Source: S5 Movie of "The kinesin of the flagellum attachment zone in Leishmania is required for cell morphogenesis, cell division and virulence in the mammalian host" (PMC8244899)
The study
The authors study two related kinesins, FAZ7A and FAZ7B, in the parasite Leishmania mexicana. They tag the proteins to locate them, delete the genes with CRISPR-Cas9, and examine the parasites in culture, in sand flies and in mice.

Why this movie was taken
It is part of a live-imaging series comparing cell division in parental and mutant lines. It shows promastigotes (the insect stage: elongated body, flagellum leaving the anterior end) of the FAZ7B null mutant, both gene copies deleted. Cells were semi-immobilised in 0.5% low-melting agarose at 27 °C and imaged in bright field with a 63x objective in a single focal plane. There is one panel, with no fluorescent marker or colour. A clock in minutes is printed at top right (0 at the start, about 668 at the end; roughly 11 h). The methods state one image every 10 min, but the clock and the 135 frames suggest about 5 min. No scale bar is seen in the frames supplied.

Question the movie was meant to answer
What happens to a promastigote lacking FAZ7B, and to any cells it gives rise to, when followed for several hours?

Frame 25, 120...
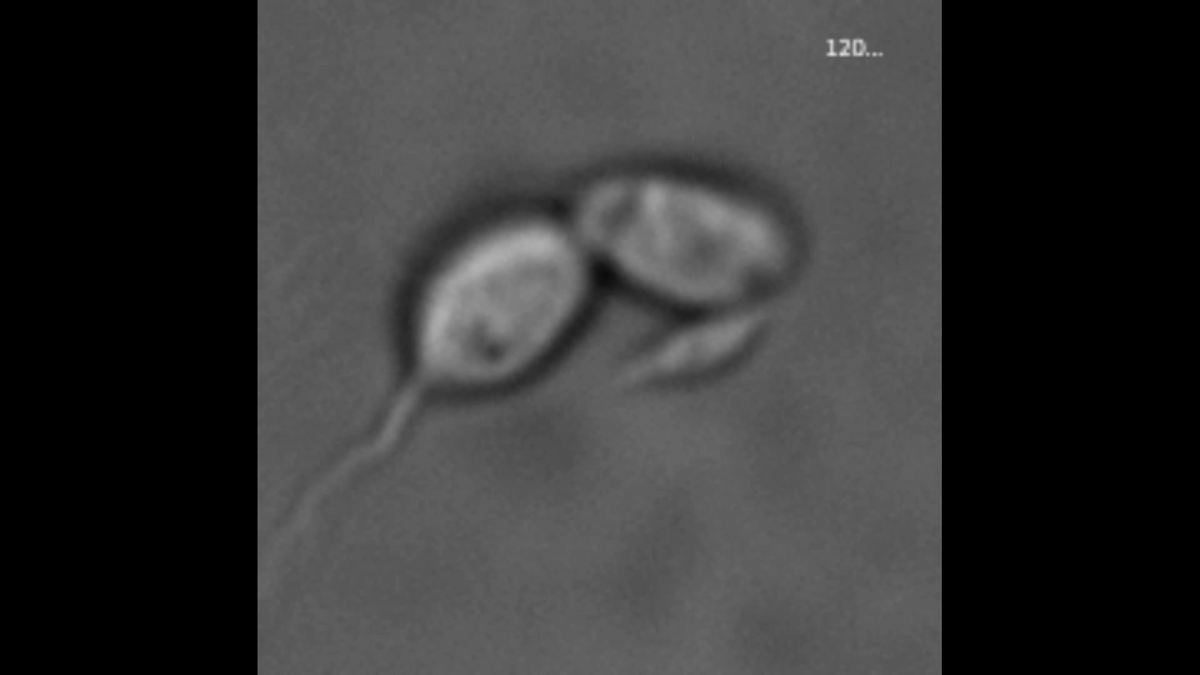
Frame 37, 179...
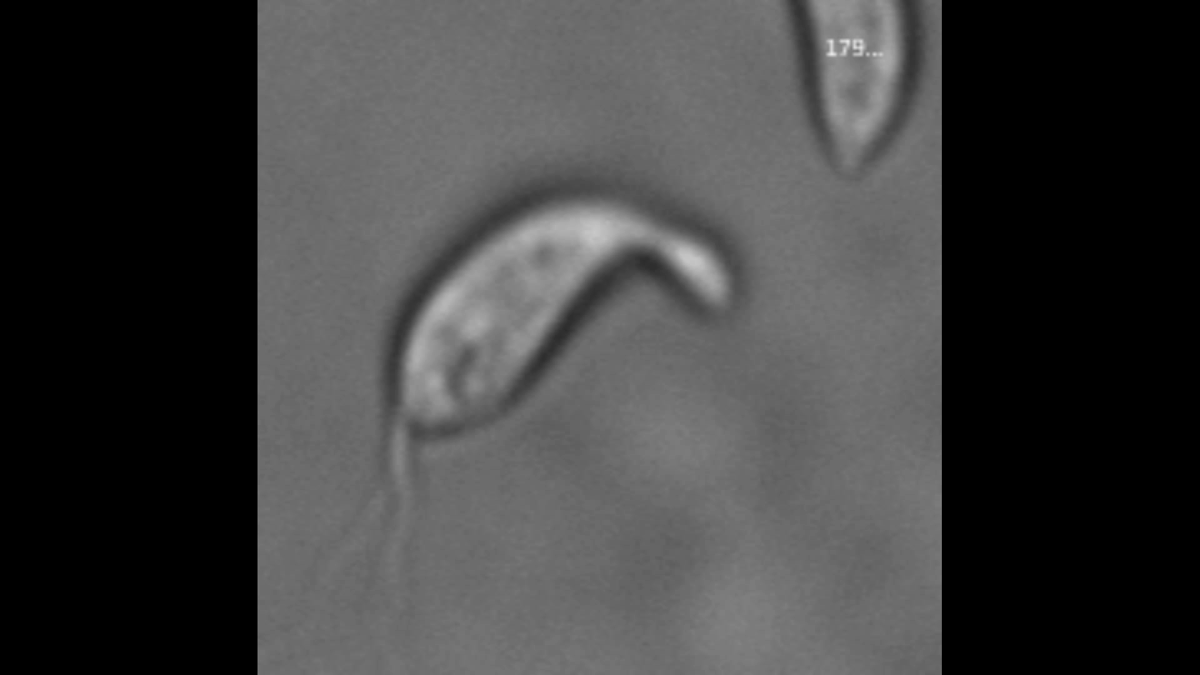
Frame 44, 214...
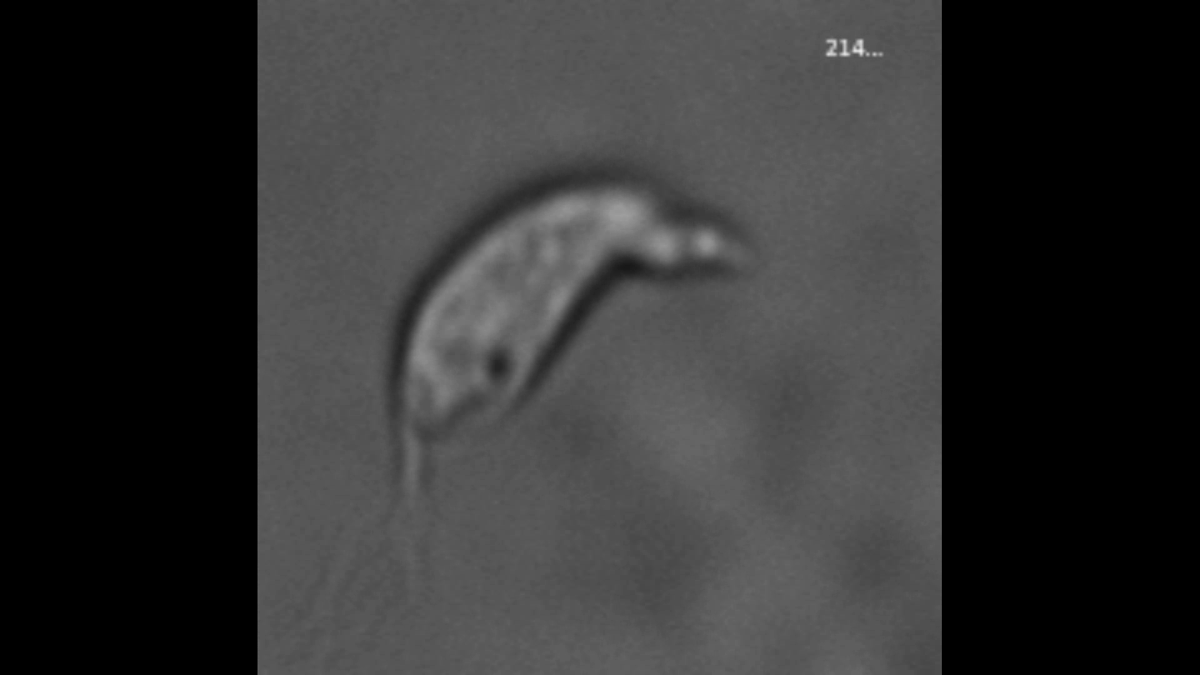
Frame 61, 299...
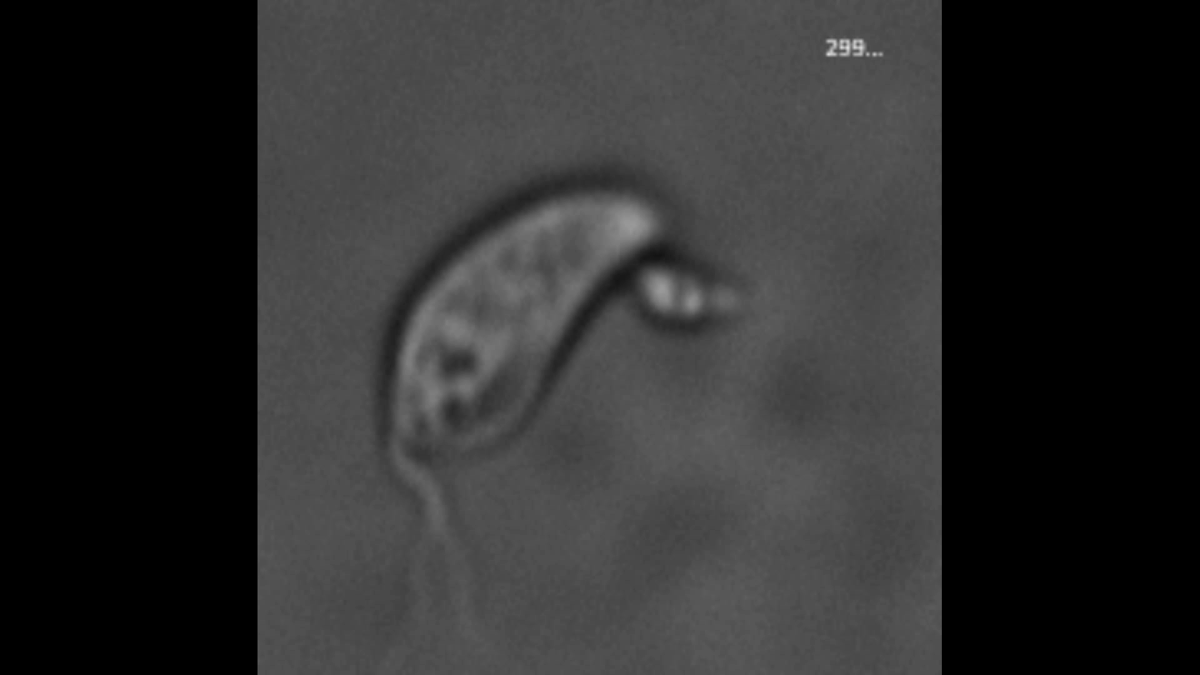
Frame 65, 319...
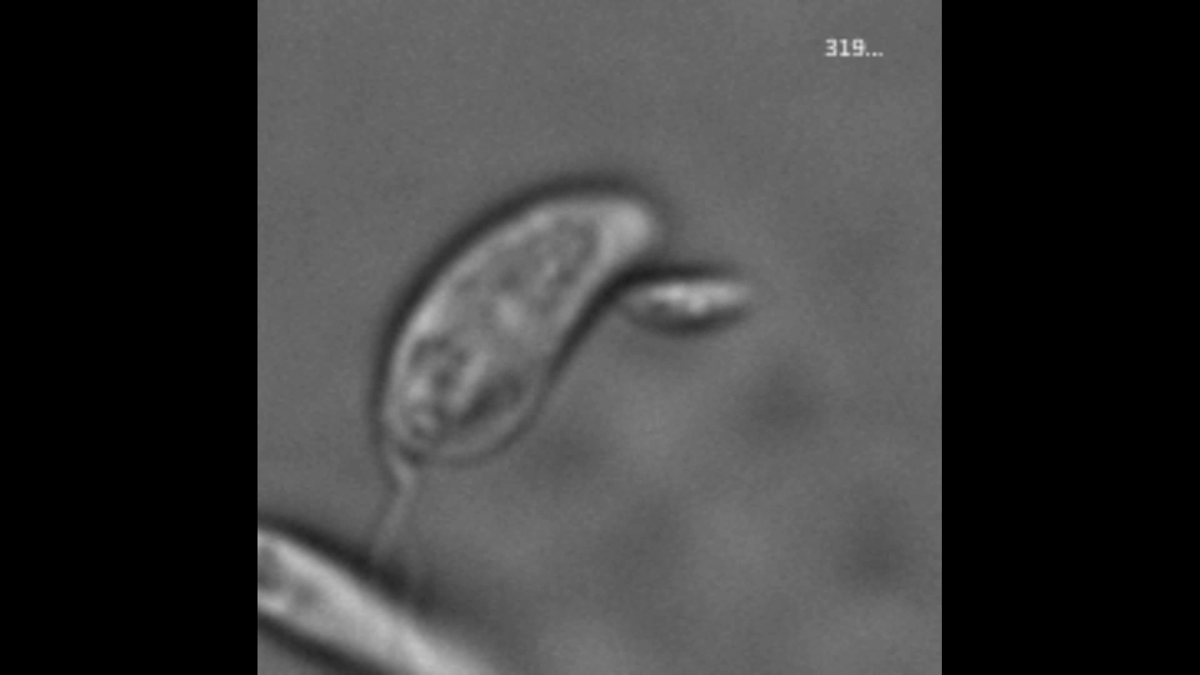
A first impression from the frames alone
A small flagellum-less posterior appendage persists for about 9 h and through a second division. Seen: a slender piece appears as the first daughters open (about 110 min). It is joined by a visible neck or fine stalk at 179-274, 339-389 and 439 min, and it still accompanies the lineage at 668 min. It neither grows into a cell, merges back, lyses nor clearly detaches. Known: abnormal posterior processing in trypanosomatids can yield anucleate cytoplasts, usually thought of as products shed at division. Inference: this could be a cytoplast precursor that is never cut off and is passed to one descendant, so some small bodies counted as cytoplasts in fixed mutant samples might still be attached. Contents and continuity are unproven without markers.

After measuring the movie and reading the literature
A leftover cell fragment stays tethered for hours
In one filmed division of a Leishmania cell lacking the kinesin FAZ7B, a small flagellum-less fragment that the authors call a cytoplast seems to stay hinged to the tail tip of one daughter for about four hours, and then merely keeps company with that daughter's offspring.

What cannot be tested comes first: there is no membrane or DNA marker and no parental division film, so continuity, contents and any dependence on FAZ7B are open. What follows rests on one cell.

A FAZ7B-null Leishmania promastigote divides, and as the daughters part a third, small body without a flagellum appears. The first reader said that it stays on the retained daughter for about nine hours and is passed through a second division. The body is real; attachment is supported for only part of that time.

At 105-115 min a slender piece lies between and then beyond the daughters. Until 174 min it sits at the far end of, or under, the daughter that later leaves, so its owner cannot be told. Once that daughter has gone, at 179 min, the retained cell carries a necked appendage at its posterior. A stalk to the tip shows in 6 of 8 enlarged frames from 68 to 81, and the body swings once, by 185 px, with its near end apparently fixed at the tip. Its projected area does not grow (54 frames, slope +19 px/h, p=0.55).

Against this, 5 of 9 enlarged frames from 52 to 66 show a gap, and the segmented gap has a median of 28 px, although it persists where a stalk is visible. As the cell splits again the tapered end points at the cleft, touches the right daughter, and between frames 108 and 109 comes to lie on the left one. 'Inherited by one descendant' is therefore not shown. The stalk is seen in 1 of 3 mutant division films. In S7 small bodies stay for about seven hours without a traced stalk and one changes neighbour, so company alone can persist; S6 has none.

The paper names this event: S5 is captioned as two cells and a small cytoplast, and S6 Fig plots the class at 43% of abnormal divisions. The text mentions attached cytoplasts in monster cells, and Fig 5H shows one incompletely separated in an amastigote. The passages read do not say that this cytoplast stays on a posterior stalk; the text says it is released. Posterior bridges before abscission are known in T. brucei, and retained flagellar bridge remnants in Leishmania FAZ2 mutants.

I conclude that this is a known cytoplast with probable late or failed final cutting: a modest addition. That some counted cytoplasts were still attached is untested. Cytosolic GFP with bleaching, plus parental films in the same agarose, would settle it.

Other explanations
1) Remnant of a stretched posterior bridge between the daughters, kept by one when they part at 174-179 min (about 40%, not exclusive of the above). For: piece lies between the posteriors at 23-24; bright base and thread at 29; neck exposed just when the other daughter leaves. Against: a whole bridge is never seen. 2) A cut-off cytoplast merely sticking to, or trapped beside, the cells (about 25% for 179-450 min; about 65% after 475 min). For: gaps at 57-66, change of contact at 108-109, S7 piece that changes neighbour. Against: neck at 37-41, stalk at 70-78, swing at 86-87. 3) The daughter's own drawn-out posterior tip, the earlier piece having left with the other daughter (about 15%): identity across 36-37 is not traced. 4) Unrelated debris or a neighbour (under 5%): it arises inside the dividing pair. 5) Focus or splicing artefact (under 2%): seen in all frames that I enlarged from 37 on apart from ambiguous frame 98, under an evenly advancing clock.

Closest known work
Nearest: PMC8244899 (source; passages and figures opened): the same object, described as a released cytoplast; attached cytoplasts described only for monster cells and in amastigote EM. Left as new: the posterior stalk and its hours-long persistence in one near-normal promastigote division. PMC4159584 (passages opened): T. brucei daughters joined before abscission by a cytoplasmic bridge at or near the posterior end, probably containing microtubules; similar site, but it joins two whole cells. PMC7608989 (passages opened): L. mexicana FAZ2 null cells stay joined by a flagellum-to-flagellum bridge, and about 14% of one-flagellum cells carry a likely bridge remnant; a retained division remnant in a FAZ mutant, but anterior and flagellar. PMC10863849 (passages opened): KIN13-5 loss misplaces the T. brucei furrow and leaves a posterior-to-posterior bridge. PMC7994562 (abstract only): animal midbody remnant inherited by one daughter; analogy only.

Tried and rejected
Segmented gap between piece and body: median 28 px in frames 46-108, but present even where a stalk is visible, so it cannot decide attachment. Full inheritance to 668 min: rejected as unproven after the change of contact at 108-109. S8 and S9 opened to look for swimming cells with appendages: only low-magnification track overlays. Merging back and lysis looked for and not seen. Searches for a cytoplast kept through a second division and for midbody or zoid parallels found none in titles or abstracts; full texts were not exhaustively read.

